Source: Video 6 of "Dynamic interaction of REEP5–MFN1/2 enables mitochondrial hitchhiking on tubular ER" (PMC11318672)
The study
In cultured mammalian cells, the authors study REEP5, an ER tubule-shaping protein, and the mitochondrial proteins mitofusin 1 and 2 (MFN1/2), and ask whether they affect contact between the two organelles and the position and movement of mitochondria.

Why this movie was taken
To view both organelles live at high resolution, in untreated human U2OS cells expressing mEmerald-REEP5 (green, tubular ER) and a low level of HaloTag-MFN2 (red, JF549 ligand, mitochondria). Imaging was by grazing incidence structured illumination microscopy at 37°C, in low-glucose medium with Trolox. One frame every 10 s; the caption gives 7 min 30 s in all. The file seems to join several cropped clips, probably four, and the printed clock probably restarts for each. Each clip shows the merge and the red channel alone, side by side in the first frame and stacked in the last. White and yellow arrowheads are the authors' marks. Scale bars 0.5 µm.

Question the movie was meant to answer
How do mitochondria and ER tubules behave relative to each other over time?

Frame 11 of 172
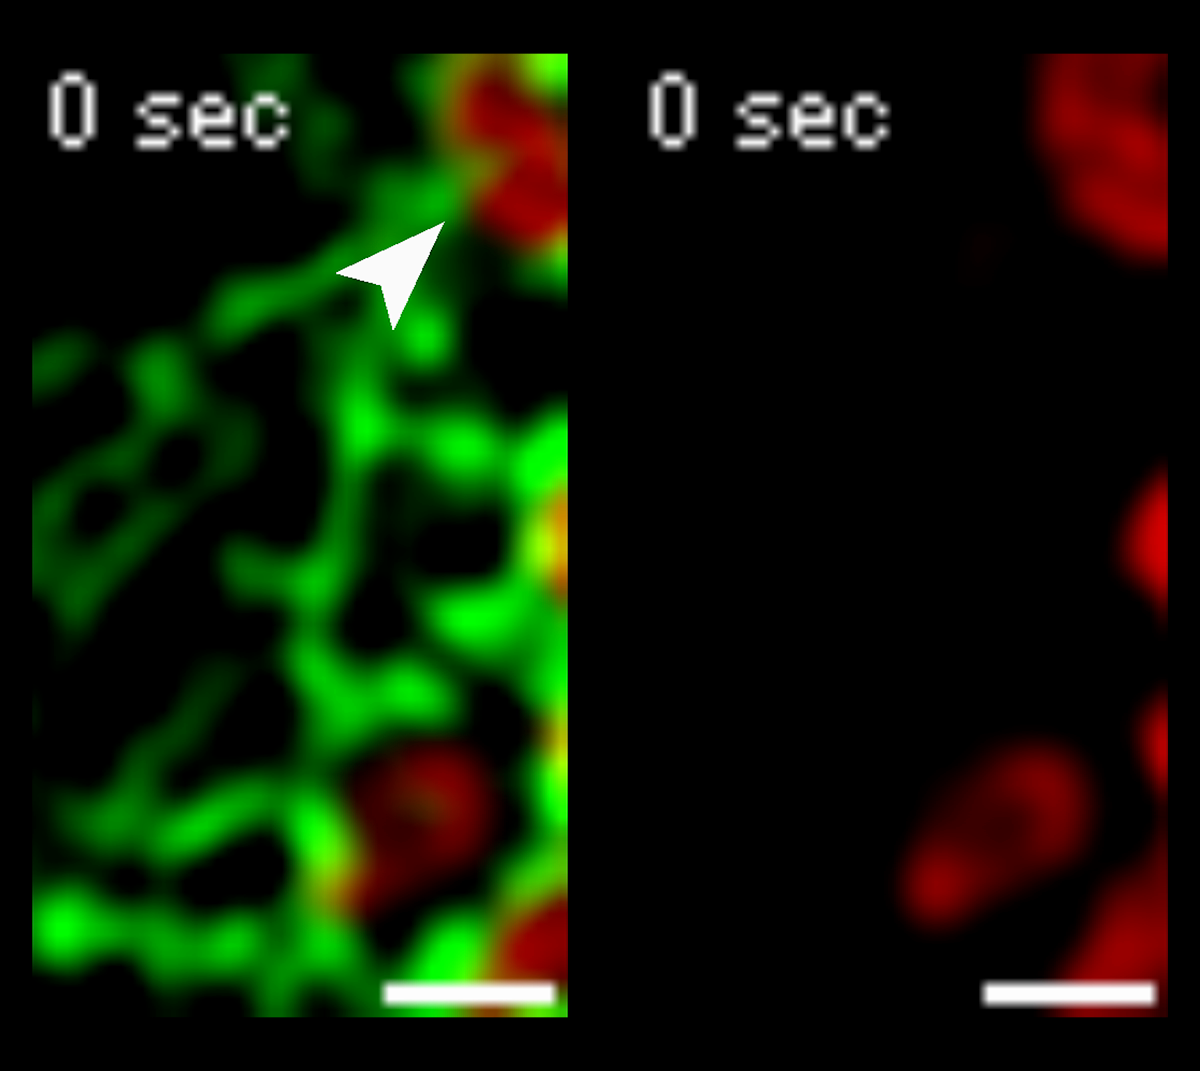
The system is the tubular ER of a living U2OS cell and the mitochondria threaded through it. REEP5 inserts hairpins into the ER membrane and helps keep it curved into tubules, which join at three-way junctions. MFN2 sits mainly in the mitochondrial outer membrane, where it drives fusion with MFN1; other work also places some MFN2 at the ER and implicates it in ER–mitochondria tethering, though its exact role there is debated. Both organelles are pulled along microtubules by motors, and ER tubules also slide and grow. The movie asks whether a mitochondrion and the tubule beside it move together, as a physical link would predict, or independently.

At time zero, REEP5 outlines a connected mesh of tubules, denser near the mitochondria and sparser away from them, probably toward the cell edge. A short mitochondrion, about 0.7 µm long, has a MFN2-bright rim around a dimmer interior, as expected for an outer-membrane protein, and an ER tubule overlaps one end. At the arrowhead, another tubule meets the edge of a larger mitochondrion. These are candidate contacts only: the gap at a true contact, typically 10–30 nm, is below this resolution, and one frame cannot show whether they hold during movement.

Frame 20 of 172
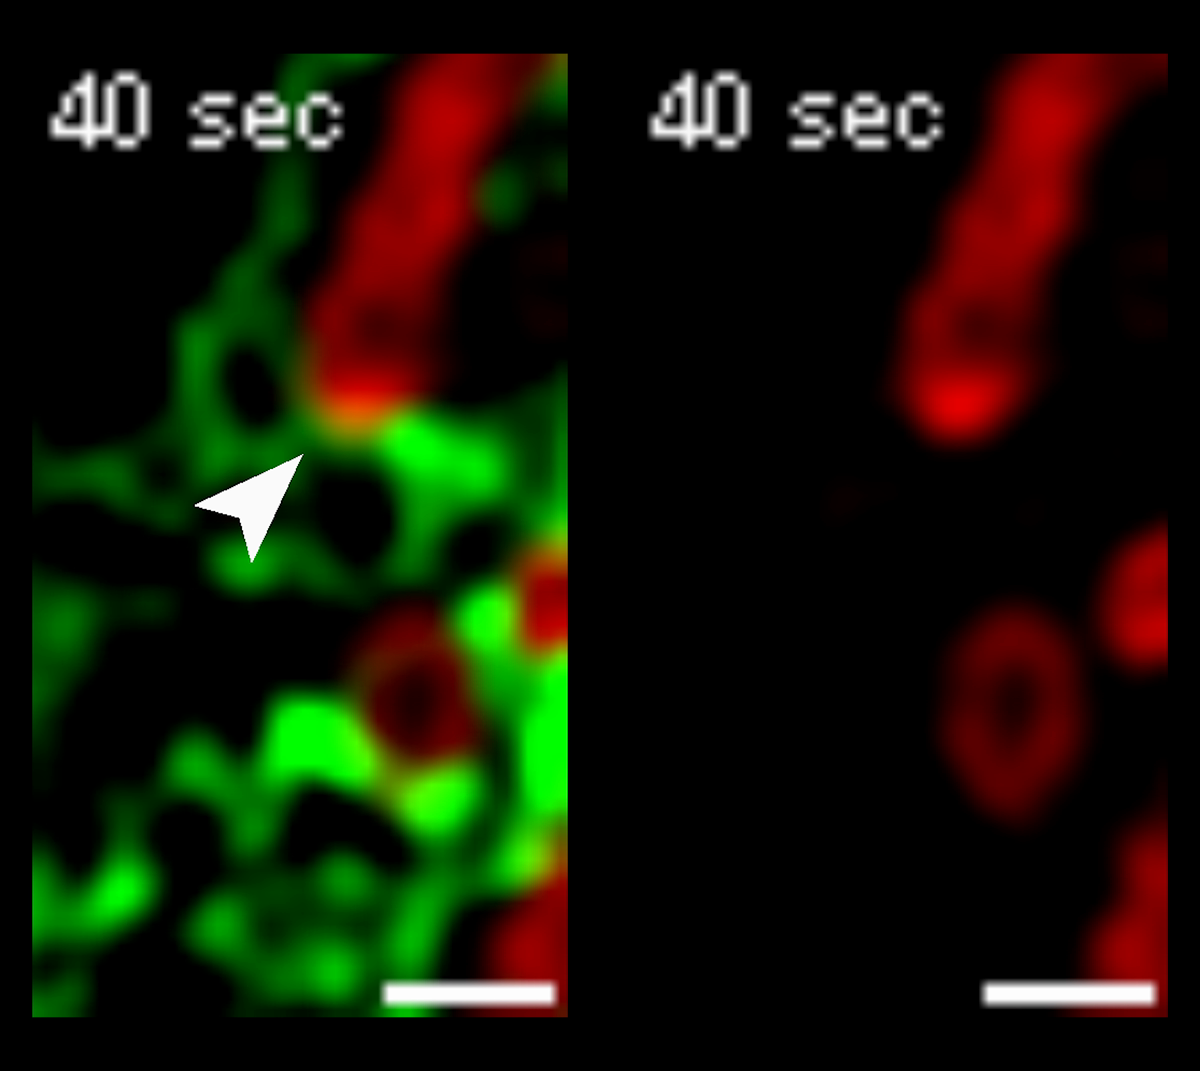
The larger mitochondrion extends its tip through the ER mesh in a stop-and-go way, and ER overlap at the tip is strong after each advance but weak during the pause between them. The tip advances roughly 0.4 µm by 10 s, slips back slightly or pauses through 20–30 s, then gains about 0.3 µm by 40 s. This pattern fits motor pulling along a microtubule, probably interrupted by opposing motors or drag. REEP5 overlaps the tip brightly at 10 s, falls to roughly a quarter of that at 20–30 s, when tubules lie beside the tip rather than on it, and returns at 40 s as the tip abuts a bright tubule and a small ER loop. The tip may therefore lose one contact and meet another, although the tubules rearrange within 10 s and this sampling cannot show which change comes first. From 10 s, MFN2 is brightest at the tip, which could be local enrichment or simply the tip's height in the grazing beam.

The short mitochondrion turns and becomes a clearer MFN2 ring. An ER patch stays against its lower end from 10 s onward, so this contact looks more persistent than the mesh around it.

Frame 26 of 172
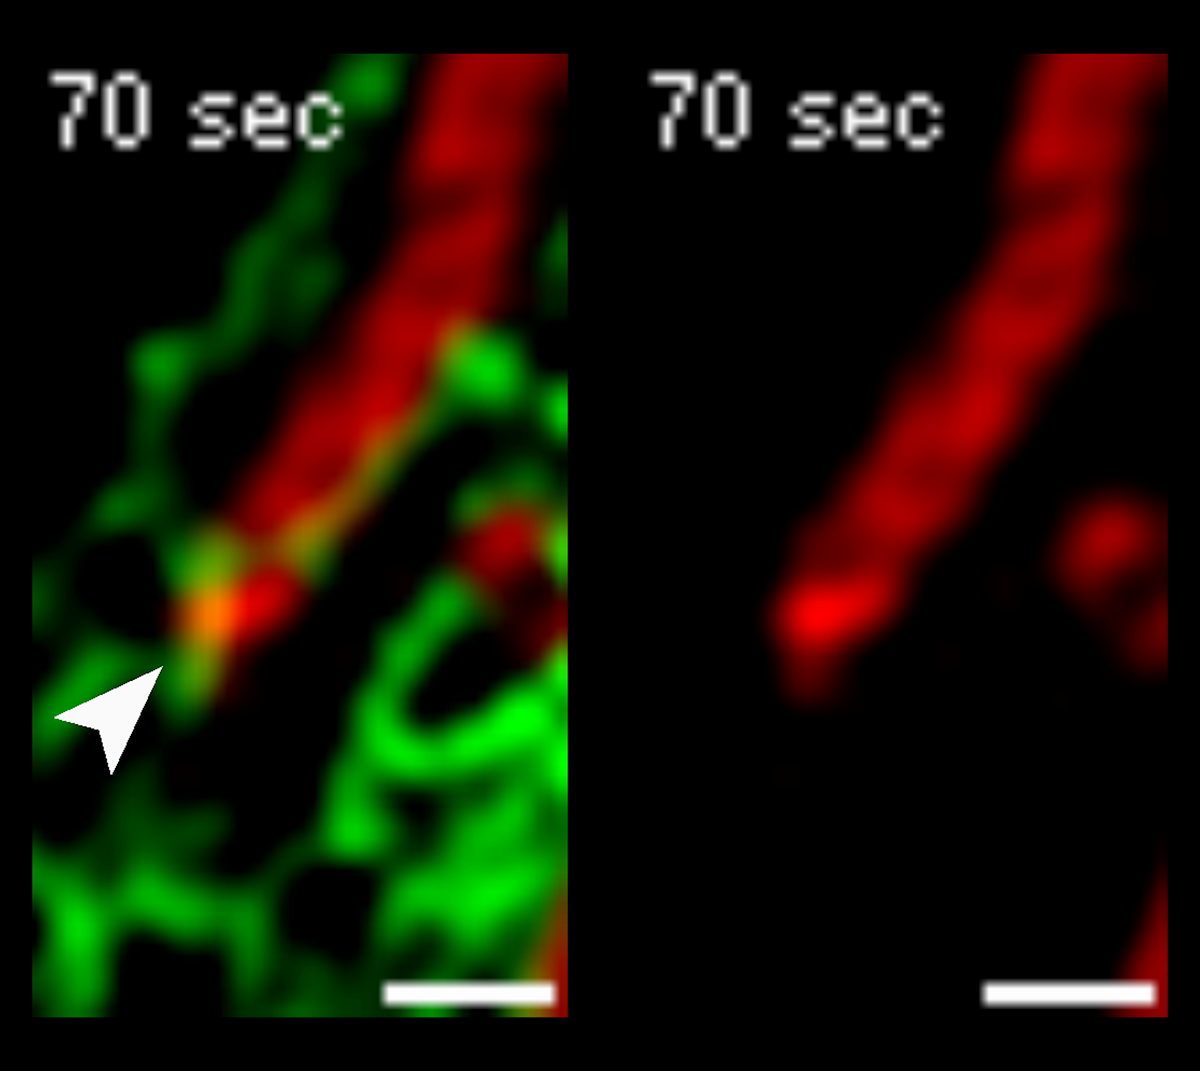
The larger mitochondrion makes its longest advance so far and then nearly stalls, with ER held close to its tip throughout. The tip gains roughly 0.6 µm by 50 s, probably under motor pull, briefly tapering into a narrow, MFN2-faint nose. It gains much less by 60 s and barely moves by 70 s. REEP5-labelled ER lies against the tip at all four time points, overlapping its MFN2-bright end at 60–70 s, and from 50 s a tubule also runs along one flank. That persistence favours coupling, but a shared microtubule track could produce it too. The ER loop beside the tip hardly moves from 50 s, so the tip may now be docked against a fairly stationary part of the network; whether that causes the stall is a guess.

The short mitochondrion keeps its ring to 50 s, then looks notched and shifts away. By 70 s the ER patch near it has given way to an open loop of tubule touching what is probably the same mitochondrion, so adjacency persists while the ER's shape does not.

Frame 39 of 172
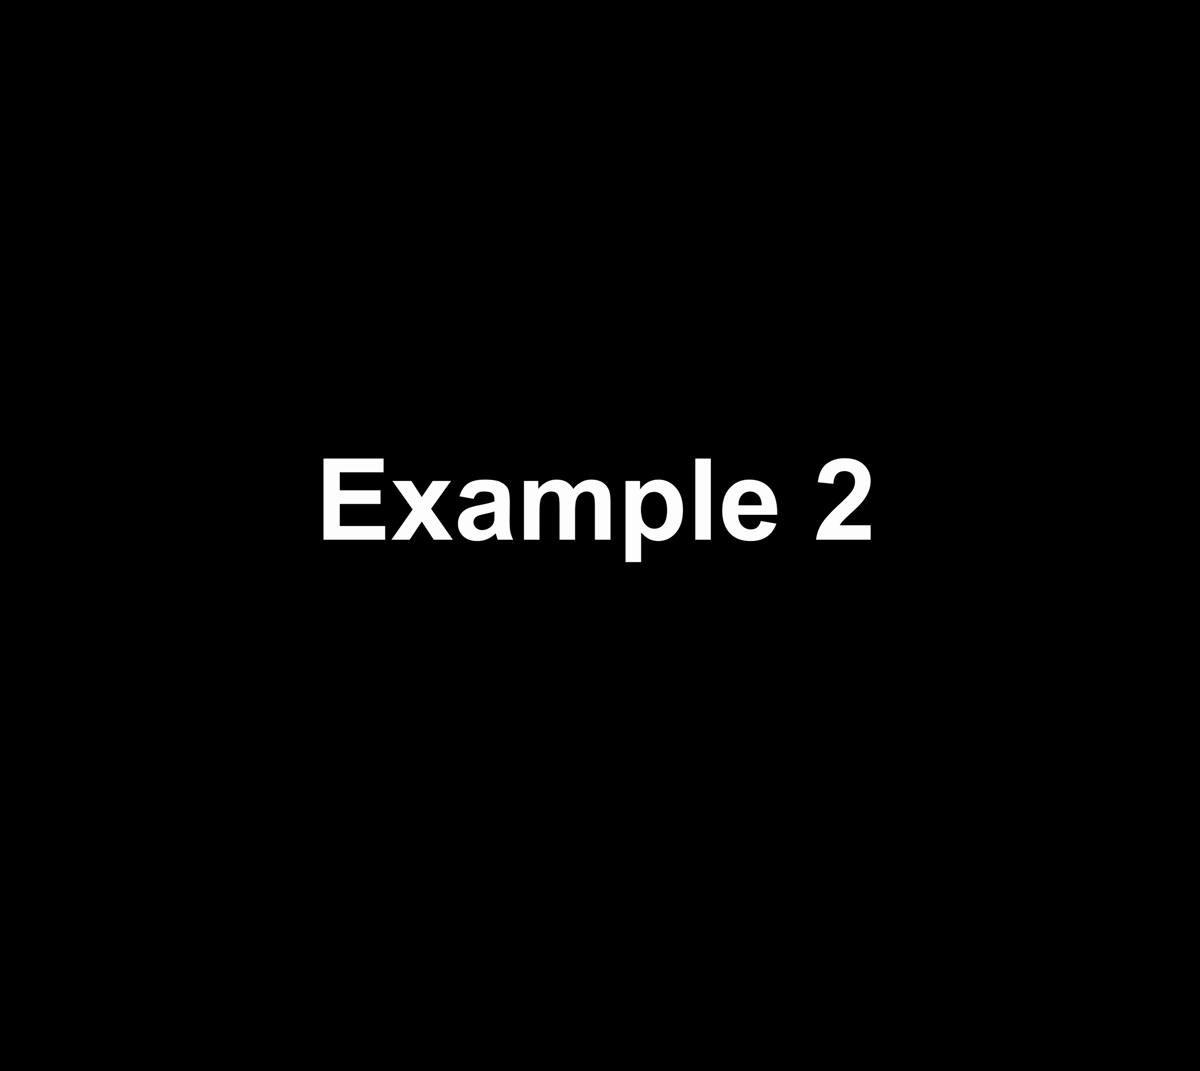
The mitochondrial tip makes one more short step and then holds, with REEP5-labelled ER still against it. Between 70 and 80 s the MFN2-bright end moves forward about 0.25 µm into the space held by the faint nose, and becomes a compact spot that barely moves by 90 s. The 70 s stall was therefore only a pause. An ER strand already lay beside that nose at 70 s, so the tip may have slid along an existing tubule rather than dragging a fixed contact. At 80 and 90 s, ER overlaps the same side of the MFN2 spot, and another tubule appears to cross the mitochondrion about 0.5 µm behind it; no division follows there.

The short mitochondrion changes outline and shows a MFN2 ring again at 90 s. ER stays beside it while the neighbouring loop remodels.

This example ends here: contact near the tip outlasts mesh rearrangement, which favours coupling but does not prove a tether or MFN2's part in one. The next example is a separate clip.

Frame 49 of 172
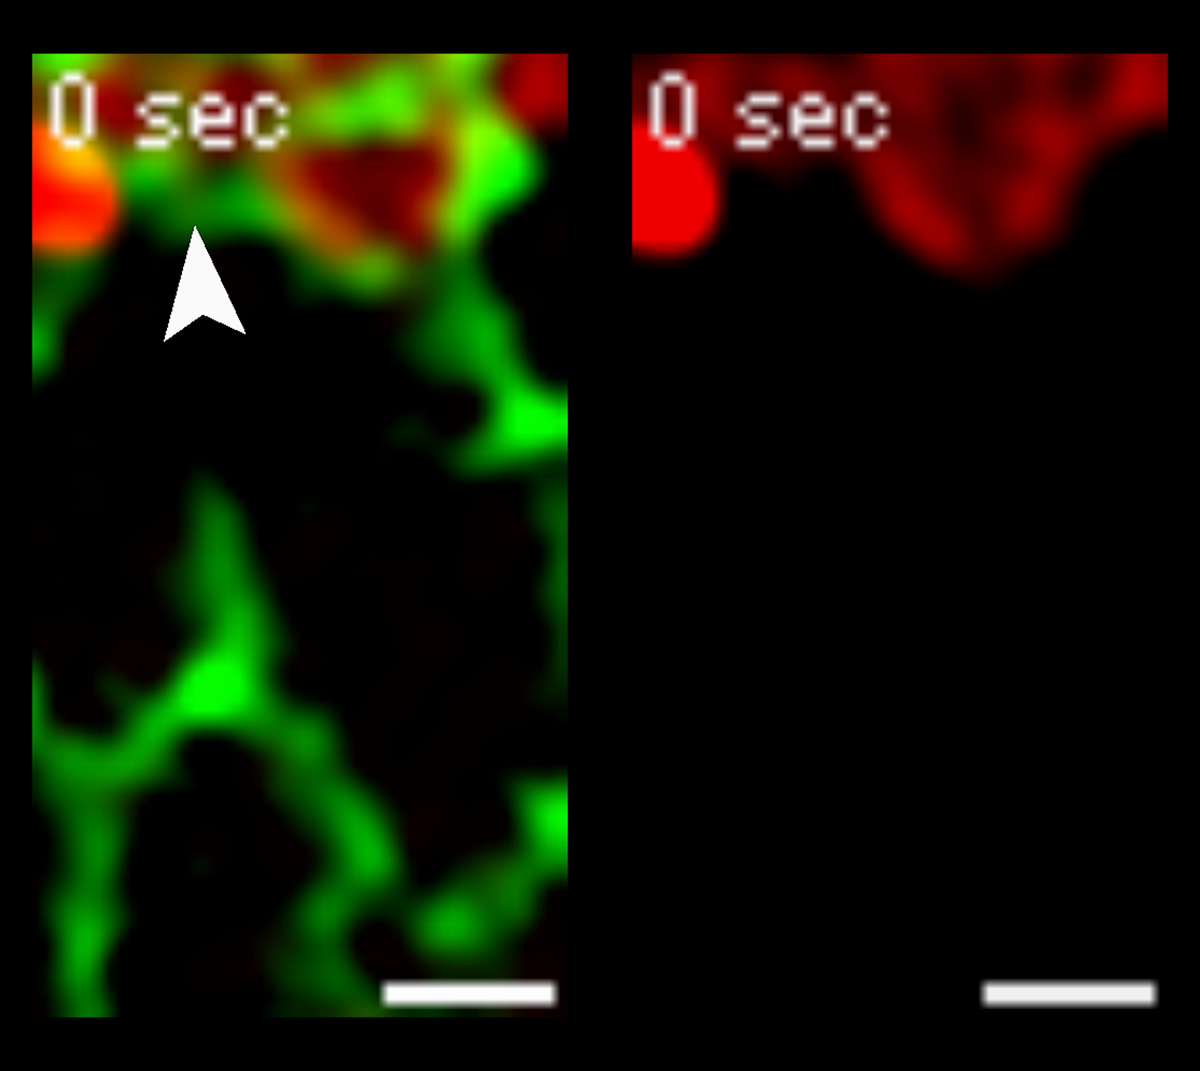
A second region now starts from its own time zero, where mitochondria lie along the edge of an open space that has few ER tubules and no visible MFN2. One mitochondrion ends bluntly, about 0.6 µm wide, with MFN2 again outlining a dimmer interior. REEP5-labelled ER wraps its flanks and overlaps its end, and a tubule leads away from it. Beside it sits a compact, much brighter MFN2 body, perhaps a rounded mitochondrion or the end of one. It could carry more MFN2, or simply lie closer to the coverslip in the grazing beam.

At the arrowhead, ER bridges these two bodies, over only faint MFN2 signal. Across the gap, roughly 0.65 µm away, a tubule rises from a bright three-way junction and appears to end freely, pointing toward the mitochondria. It may be growing, retracting or leaving the illuminated layer. The space offers a useful test: if a mitochondrion enters it, ER could accompany, precede or follow it. Nothing has moved yet.

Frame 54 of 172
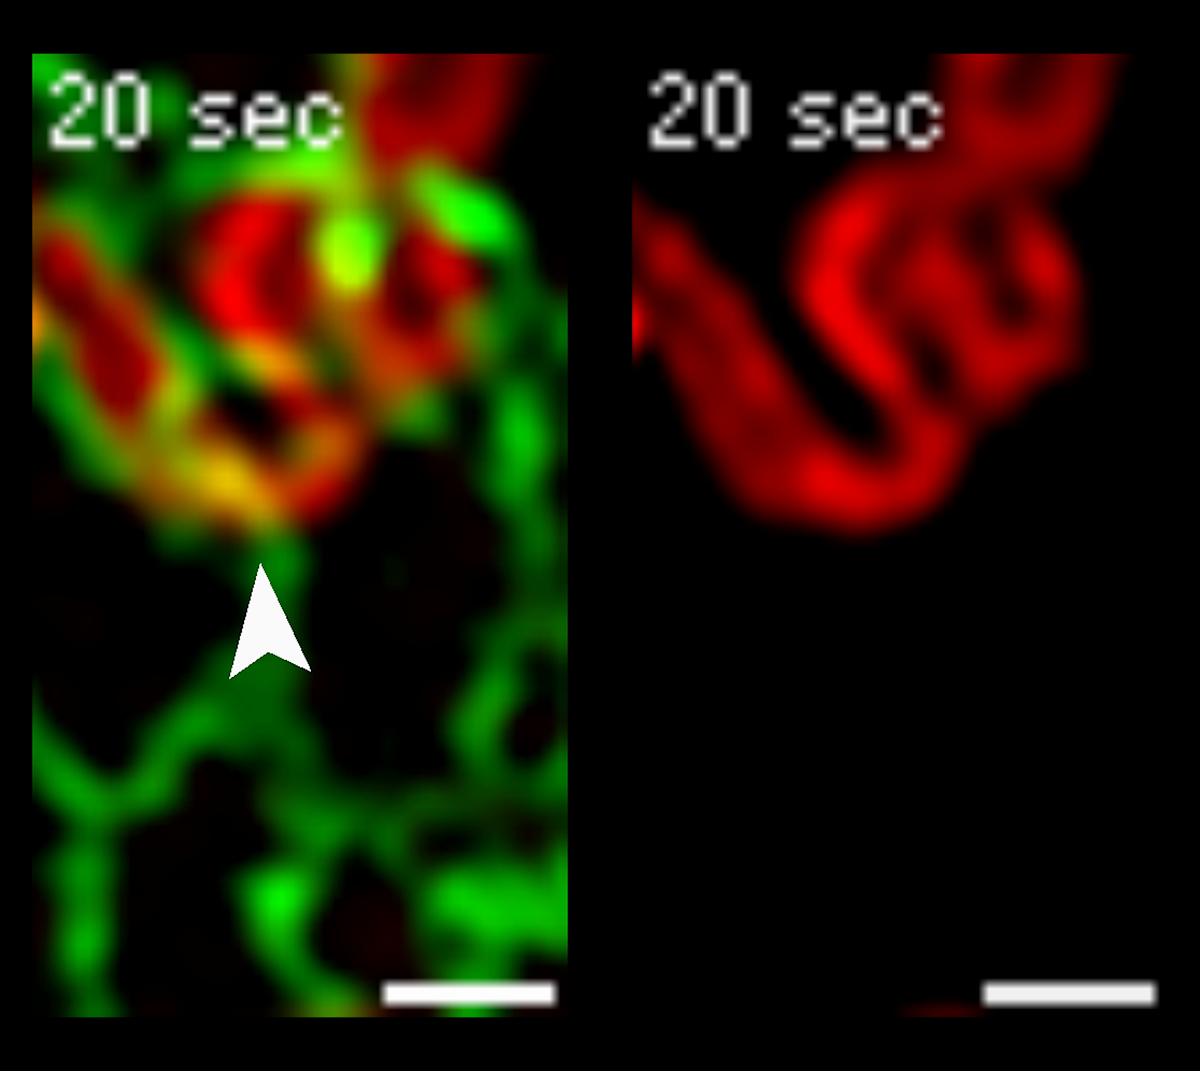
A mitochondrion has entered the space as a bend rather than a tip, with ER joined across the gap ahead of it. By 10 s REEP5 marks a beaded tubule from the three-way junction to the ER beneath the mitochondrion, so the free end has probably extended to meet ER advancing with the mitochondrion, although an out-of-layer tubule coming into view could look the same. MFN2 now fills the place where ER alone bridged the two bodies. By 20 s the bend has advanced roughly 0.6 µm further and drawn out into a U of MFN2-outlined mitochondrion.

The ER junction stays nearly in place while the tubule to the bend shortens from about 1 µm to 0.5 µm, and ER also lines the flank of the U. A leading bend suggests force applied along the mitochondrion's side: a pulling ER link would fit, but so would motors on a shared microtubule or buckling under compression. ER was at the leading edge before the 20 s advance, which favours coupling without showing which organelle drives it.

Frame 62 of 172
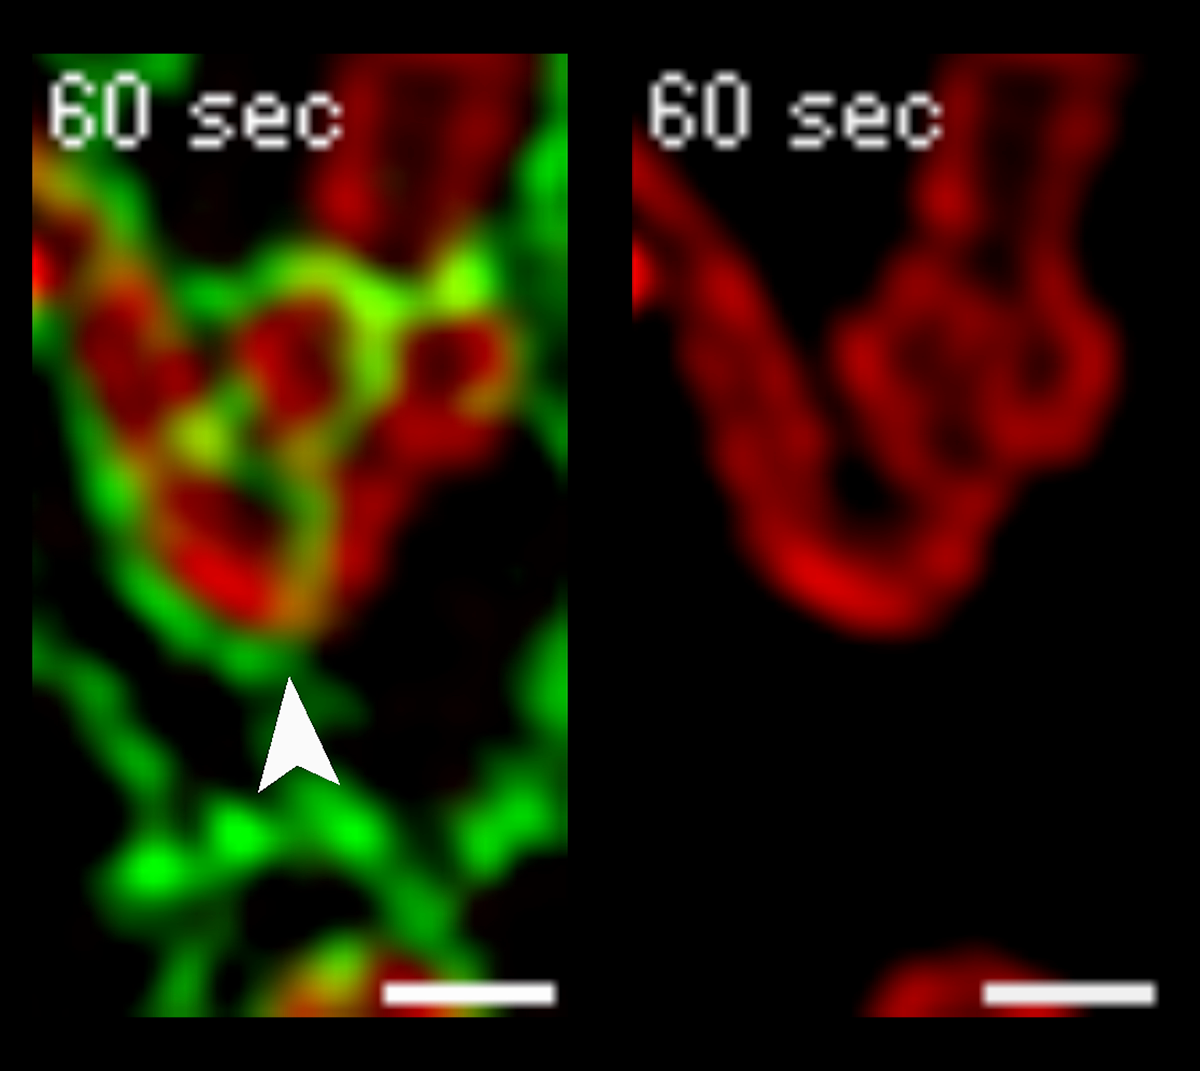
The ER link stays joined to the mitochondrial bend while first its far end and then the bend itself move, so the connection looks real but slack. At 20–30 s the bend holds, yet the point where the tubule joins the network recedes by about 0.4 µm, roughly doubling the free tubule to 0.9 µm without dragging the bend back. The bend then recoils about 0.25 µm by 40 s as the U flattens. REEP5 still marks a tubule from the apex to the junction, now roughly 1.2 µm long. The bend next advances about 0.3 µm in each of two intervals, passing its earlier position by 60 s, while the gap to the now nearly stationary junction closes.

ER may be drawing the bend forward, but the tubule lengthened before the recoil and is kinked at 40 s, which argues against strong tension then. Motors or stress along the mitochondrion could drive the advance, with fluid ER membrane lengthening and shortening passively. The link is faint at 50–60 s, so its continuity is uncertain, although ER still lines the flank and apex. Another mitochondrion, also overlapped by ER, appears across the gap.

